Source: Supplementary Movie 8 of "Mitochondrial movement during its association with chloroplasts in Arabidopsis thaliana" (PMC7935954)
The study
The authors use confocal laser-scanning microscopy to track mitochondria in leaf mesophyll cells and protoplasts (cells with the wall removed) of Arabidopsis thaliana. They measure speed, direction changes and distance travelled, and use drugs to test the role of the cytoskeleton.

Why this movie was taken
It is a close-up from a protoplast treated with 500 µM cytochalasin B, a drug that disrupts actin filaments. The description file says the plant line is MTS-Citrine (yellow fluorescent mitochondria), but the three colours fit better the paper's protoplasts with RFP-labelled mitochondria that transiently express Lifeact-Citrine, a marker of actin filaments; this is not certain. On that reading, magenta is mitochondria, green is Lifeact-Citrine and blue is chlorophyll autofluorescence of chloroplasts. Single panel. The description mentions an arrow, but none is seen in the first and last frames. The printed clock runs from 0.00 to 29.00 s over 30 frames, about 1 s apart. Scale bar 1 µm.

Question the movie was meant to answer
With actin filaments disrupted, how do mitochondria behave over time, and where are they relative to the chloroplast?

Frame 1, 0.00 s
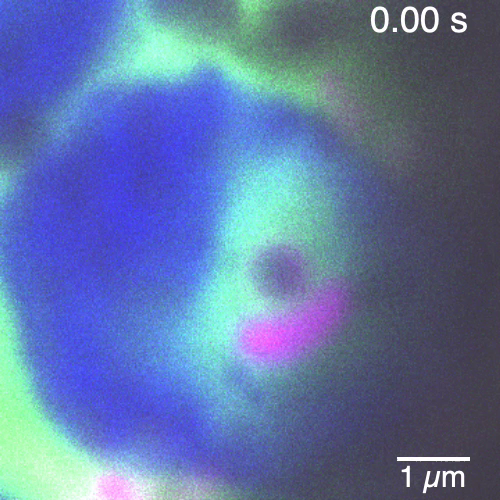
This is a leaf mesophyll protoplast, in which a thin layer of cytoplasm squeezed between vacuole and plasma membrane holds chloroplasts, mitochondria and peroxisomes. In plant cells generally, myosin XI motors carry mitochondria along actin filaments, with pauses beside chloroplasts. That closeness probably helps metabolite exchange, as in photorespiration, where mitochondria process glycine derived from chloroplast glycolate by way of peroxisomes. Cytochalasin B blocks actin filament growth, so the movie asks which movements survive, and whether mitochondria stay beside the chloroplast, once the tracks are disrupted.

Here one chloroplast, roughly 5 µm across by its chlorophyll, curves around a pocket of cytoplasm. A bent, sausage-shaped mitochondrion about 1.7 µm long lies in that pocket, its brighter end toward the chloroplast; other mitochondria sit at the chloroplast's outer margin. The mitochondrion excludes the cytosolic signal, so that signal cannot be matrix-targeted Citrine. If it is Lifeact-Citrine, its smooth haze with no resolvable cables fits loss of filaments, leaving the probe free in the cytosol, although fine filaments could be blurred out at this magnification. Beside the mitochondrion, a round body about 0.7 µm wide carries only faint mitochondrial signal but excludes the cytosolic marker at least as strongly as the rod does. It is therefore probably in focus and not simply an out-of-focus mitochondrion; a peroxisome fits best, though nothing here labels one. Whether the mitochondrion is held, trapped or free to drift, one frame cannot say.

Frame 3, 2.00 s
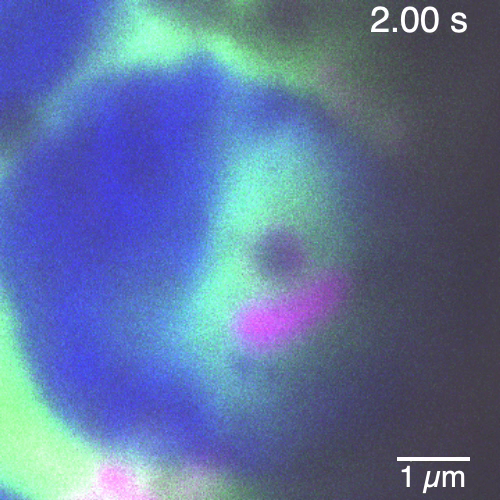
The mitochondrion is not travelling along a track in these two seconds; it moves with its surroundings. The chloroplast, the cytoplasm around it, the round body and the mitochondrion all shift the same way by about 0.2 µm, so most of this displacement is probably the whole protoplast or stage drifting, and would inflate any speed measured without correcting for it. Relative to the chloroplast, the mitochondrion keeps its place in the pocket, with the round body still beside it.

What remains is small: the mitochondrion straightens slightly and its brighter end edges perhaps 0.1 µm toward the chloroplast. Thermal jostling of a flexible organelle could do this, as could a slight tilt through the focal plane. Myosin XI-driven runs in untreated plant cells commonly reach a micrometre or more per second, so this stillness fits disrupted actin transport, but a normal pause beside a chloroplast could look the same over so short a time. The putative Lifeact haze still shows no cables.

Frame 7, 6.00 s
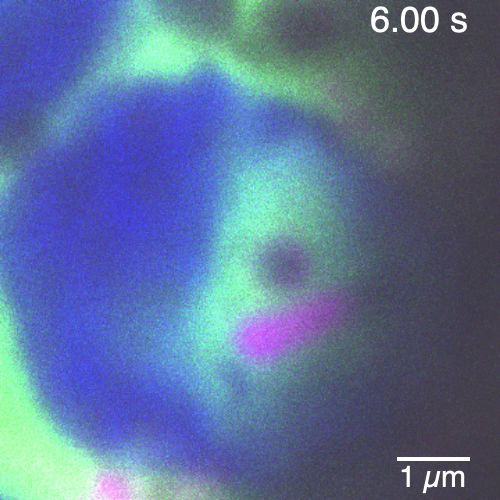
The mitochondrion still makes no directed run, and the motion it shares with its surroundings now goes backward. Chloroplast, round body and rod hold their new places until about 5 s, then return together by roughly 0.1-0.2 µm, so that by 6 s the chloroplast is almost where it started. A reversing motion fits rocking of the protoplast or stage better than steady drift, and it would be misread as mitochondrial movement if the chloroplast were not used as reference.

Against the chloroplast, the rod shifts by less than about 0.05 µm and keeps its tilt to within a few degrees, so it has not pivoted. It looks slightly straighter, and a thin band of cytosol, widest near 4 s, opens between it and the round body. That gap suggests the two bodies are not rigidly joined, though a slight focus change could also reveal it. Flexing without travel fits a flexible organelle jostled in cytoplasm. Small bodies that exclude the marker fade in and out beneath the mitochondrion, probably by passing through focus, so the surrounding cytoplasm still seems fluid enough for local motion. No cables appear in the pocket.

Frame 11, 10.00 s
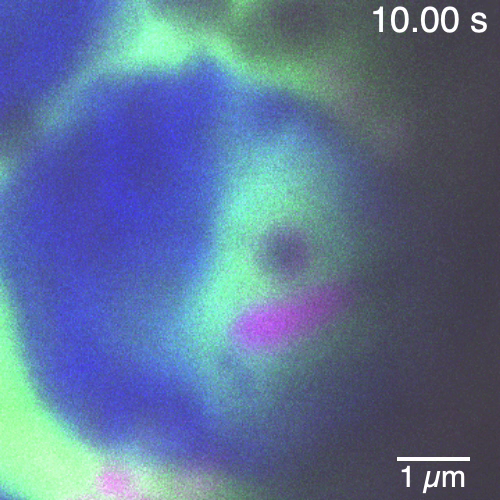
The mitochondrion rocks in place: between 6 and 8 s it swings flatter by roughly 10°, its far end moving about 0.1 µm away from the round body, and by 10 s it has swung more than halfway back. Its middle hardly moves against the chloroplast, so this is a turn on the spot and not a run. A swing that undoes itself within two seconds fits random jostling better than a steady motor pull, and it is what is often called mitochondrial wiggling, described as Brownian-like near chloroplasts [PMC13012880].

Chloroplast, round body and mitochondrion meanwhile shift together by about 0.1-0.2 µm, again opposite to the preceding few seconds, with much of the round body's shift in the last second; the protoplast or stage is still rocking. Over ten seconds, a rod this size free in watery cytosol would probably wander much farther. Something likely restrains it: crowded cytoplasm, the narrow pocket, residual actin or a contact with the chloroplast. The still cable-free putative Lifeact haze gives no sign of which.

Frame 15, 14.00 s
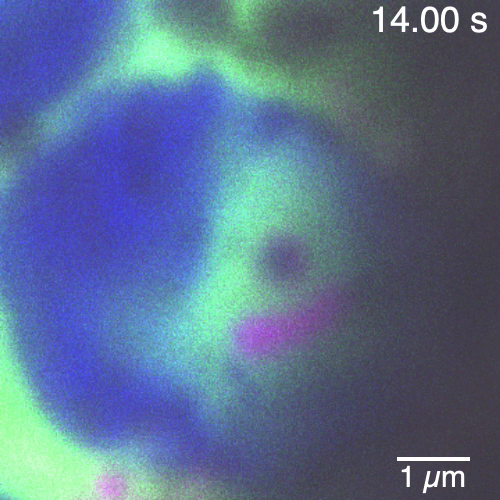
The mitochondrion flexes and rocks again without travelling. It bows by about 0.1 µm at 11-12 s, and at 14 s its far end still turns toward the round body; its tilt dips and recovers by about 5° over the same seconds. Chloroplast, round body and rod together slide back by about 0.1 µm, so the shared motion has reversed once more. With that allowed for, the rod's middle keeps its place in the chloroplast's pocket to within about 0.05 µm. Reversible bending of this size suggests thermal or cytoplasmic jostling, not a sustained motor pull.

The mitochondrion also looks thinner and dimmer, its marker now about half as bright as at the start. It still excludes the cytosolic signal as sharply as before, so it has not left focus or shrunk; bleaching is the likelier cause, and the outer-margin mitochondrion dims too. From about 13 s, the cytosolic marker also reaches deeper into the cleft between the chloroplast's lobes, while the pattern inside the chlorophyll changes slightly. Both together point to a tilt or a small change of focal plane through the chloroplast, so reshaping of the chloroplast cannot be claimed. The rod's place in the pocket favours restraint but does not distinguish a tether from simple confinement.

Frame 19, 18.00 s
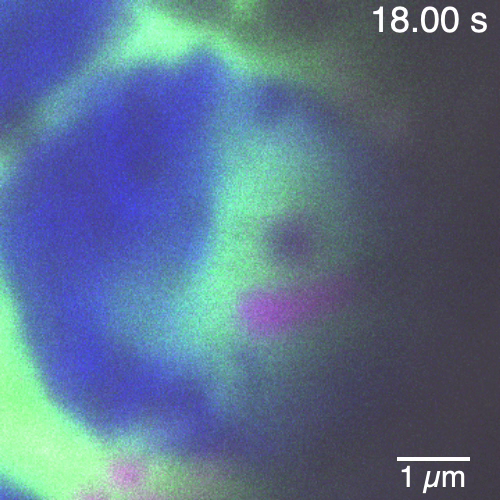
The mitochondrion is again carried by its surroundings rather than travelling on its own. Little moves until about 16 s; then the chloroplast, round body and mitochondrion shift together by about 0.2 µm over two seconds. A separate mitochondrion at the chloroplast's outer margin shifts with them, and other organelles enter from the same side, so a movement of the whole protoplast or stage explains this better than transport of single organelles.

The chloroplast also turns by about 2° while the rod turns the other way, by 5-10°, its chloroplast-facing end moving about 0.1 µm more than its surroundings while its far end roughly keeps pace. Having bent, straightened and bent, the mitochondrion partly straightens again, so it flexes reversibly, as jostling would produce. Because the chloroplast-facing end now moves most, a pivot fixed there is unlikely; loose confinement in the pocket fits better. The cytosolic marker keeps spreading into the chloroplast's cleft until about 17 s, while the pattern within the chlorophyll goes on changing, which suggests that the focal plane now cuts the chloroplast at a different level. That could contribute to the rod's apparent turn.

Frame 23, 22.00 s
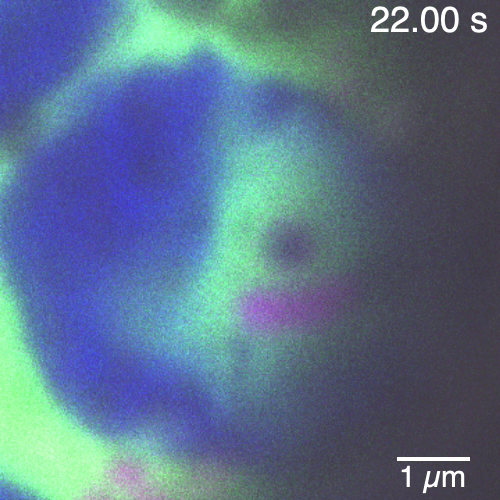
The mitochondrion stays in the chloroplast's pocket even while the shared drift nearly stops. The chloroplast, round body and the separate mitochondrion at the outer margin move back and forth by no more than about 0.1 µm and end close to where they were at 18 s. With little drift to correct for, the rod shows almost no net travel of its own, which strengthens the view that most of its earlier displacement was passive.

The rod still flexes: fairly straight at 20 s, it looks gently bowed by 21 s and stays so at 22 s. So quick a change, with no advance of either end, again fits a flexible organelle jostled in place, although a small tilt or focus change could alter its outline too. Its distance to the round body changes too little to suggest a new contact. Still no cables are resolved in the putative Lifeact haze, so the restraint could be crowding, an unseen tether or fine residual actin.

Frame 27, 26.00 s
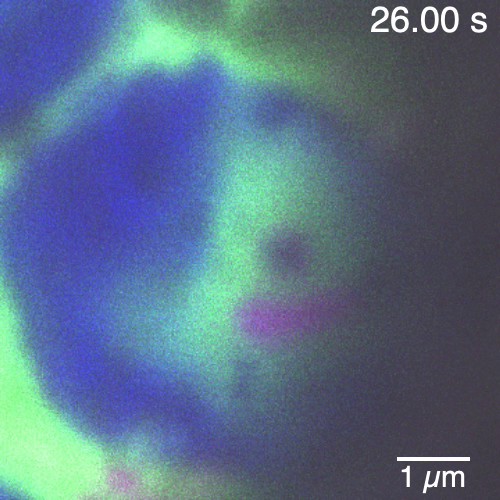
The mitochondrion is still a passenger. Within a second, the chloroplast, round body, pocket mitochondrion and outer-margin mitochondrion all jump one way by roughly 0.1-0.15 µm. Over the next three seconds they slide back past their starting places, ending about 0.1 µm or less beyond them, and the chloroplast's slight turn unwinds by 1-2°. This is the same back-and-forth motion as in earlier seconds, so rocking of the protoplast or an unsteady stage explains it better than smooth drift. It would give the mitochondrion an apparent speed near 0.1 µm/s with no motor pulling it.

Against the chloroplast, the rod's position changes by less than about 0.1 µm, near the limit its blur allows. Its bow relaxes into a straighter, slightly tilted shape by 23 s, continuing the reversible flexing. Staying in the pocket through this reversal shows that the mitochondrion moves with the local cytoplasm, as expected if it is confined in viscous or crowded surroundings; a contact with the chloroplast remains possible, since both would give the same motion.

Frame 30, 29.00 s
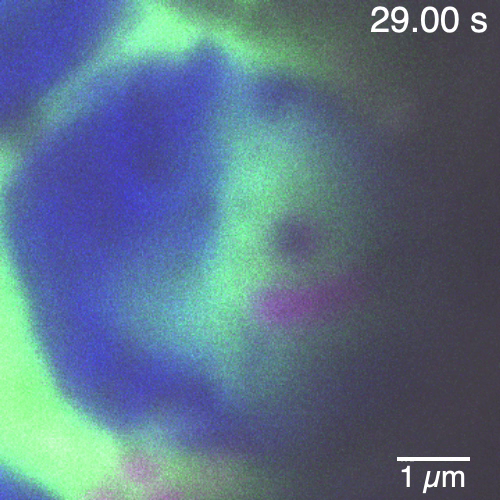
The mitochondrion ends the recording as a passenger beside the chloroplast, never having made a sustained run of its own. The shared motion comes as a jump by 27 s, a slight slip back by 28 s and another jump by 29 s, carrying the chloroplast, round body and outer-margin mitochondrion about 0.2-0.3 µm. The chloroplast's margin near that mitochondrion moves more sideways than its opposite tip, so the protoplast or chloroplast probably turns slightly as well as shifting.

The rod tilts by perhaps 5°, its chloroplast-facing end shifting roughly 0.1 µm more than the round body. Some of that is probably the shared turn, and the rest fits jostling or a focus change, since small bodies beneath the rod fade.

Over 29 s, the mitochondrion flexes but keeps its place in the pocket. This fits lost actin-driven transport with passive confinement, but without an untreated control or visible filaments, neither drug-induced arrest nor chloroplast tethering is proven.

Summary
In leaf mesophyll cells, myosin motors normally carry mitochondria along actin filaments, and mitochondria often pause near chloroplasts, where metabolite exchange is probably efficient. In this cytochalasin B-treated protoplast, one rod-shaped mitochondrion stays in a pocket of cytoplasm partly enclosed by a curved chloroplast from 0 to 29 s, without a sustained run. The round body beside it shifts by about 0.5 µm overall, and the chloroplast tip and the rod by about 0.35-0.45 µm, mostly together. This shared motion goes back and forth from the start, reversing within 2-6 s, 10-14 s and 23-26 s, and includes turns of 2-3°, so rocking of the protoplast or stage explains most of the movement. Against the chloroplast, the rod's middle never moves more than about 0.15 µm and ends almost where it began.

What remains is wiggling. The rod bows and straightens by up to about 0.1 µm, swings flatter by about 10° between 6 and 8 s and partly back by 10 s, reaches its flattest near 21-22 s, and ends turned by about 10-15°, its far end about 0.1 µm farther from the round body. Thermal jostling in confined cytoplasm could do this, and focus changes may contribute. The putative Lifeact-Citrine shows no resolvable cables.

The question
The movie answers the question partly. With actin presumably disrupted, this mitochondrion flexes and rocks but does not travel away from the chloroplast. It lies in the chloroplast's pocket throughout, its brighter end toward the chloroplast. However, a band of cytosolic signal separates that end from the densest chlorophyll, so proximity is clear but membrane contact is not.

One mitochondrion over 29 s cannot itself show that the drug stopped transport, but the study's whole-protoplast movies help. Without the drug, only about half of the mitochondrial area is still occupied after 25 s; with cytochalasin, more than nine-tenths is, which fits arrested transport. Likewise, cytochalasin D in Arabidopsis root hairs replaces linear runs with wiggling or immobility [PMC2694364]. Yet some mitochondria lying on chloroplasts in the untreated protoplast also keep their places, so staying beside a chloroplast is not by itself a drug effect. Tethering and confinement remain unseparated, and the absence of cables is weak evidence at this blur.

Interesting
First, the round body stays beside the mitochondrion throughout and sharply excludes the putative Lifeact marker, with only faint mitochondrial signal. It could be a peroxisome, making this a photorespiratory trio; three-way complexes of this kind are common in mesophyll cells and increase in light [PMC9802074]. An out-of-focus mitochondrion is less likely because its exclusion is as strong as the rod's. Its identity stays uncertain; a peroxisomal marker and z-stacks would test this.

Second, the cytosolic marker spreads into the chloroplast's cleft between about 13 and 17 s and stays there. The pocket could be a cup that changes shape, or the focal plane could have shifted through a fixed cup. The pattern within the chlorophyll changes over the same seconds, so I favour a plane shift or tilt, with moderate confidence. Fast three-dimensional imaging would decide.

Third, the rod's mitochondrial signal falls steadily by about two-thirds, and the outer-margin mitochondrion dims too. The rod excludes the cytosolic signal equally well throughout, so it has not left focus, and mitochondria in the study's fixed cell also dim, by about half in 30 s. Bleaching is therefore much likelier than a loss of focus or a physiological response. The brighter chloroplast-facing end could still mean uneven matrix marker or a tilted rod. Lower laser power, z-stacks and a membrane-potential dye in a separate channel would help.

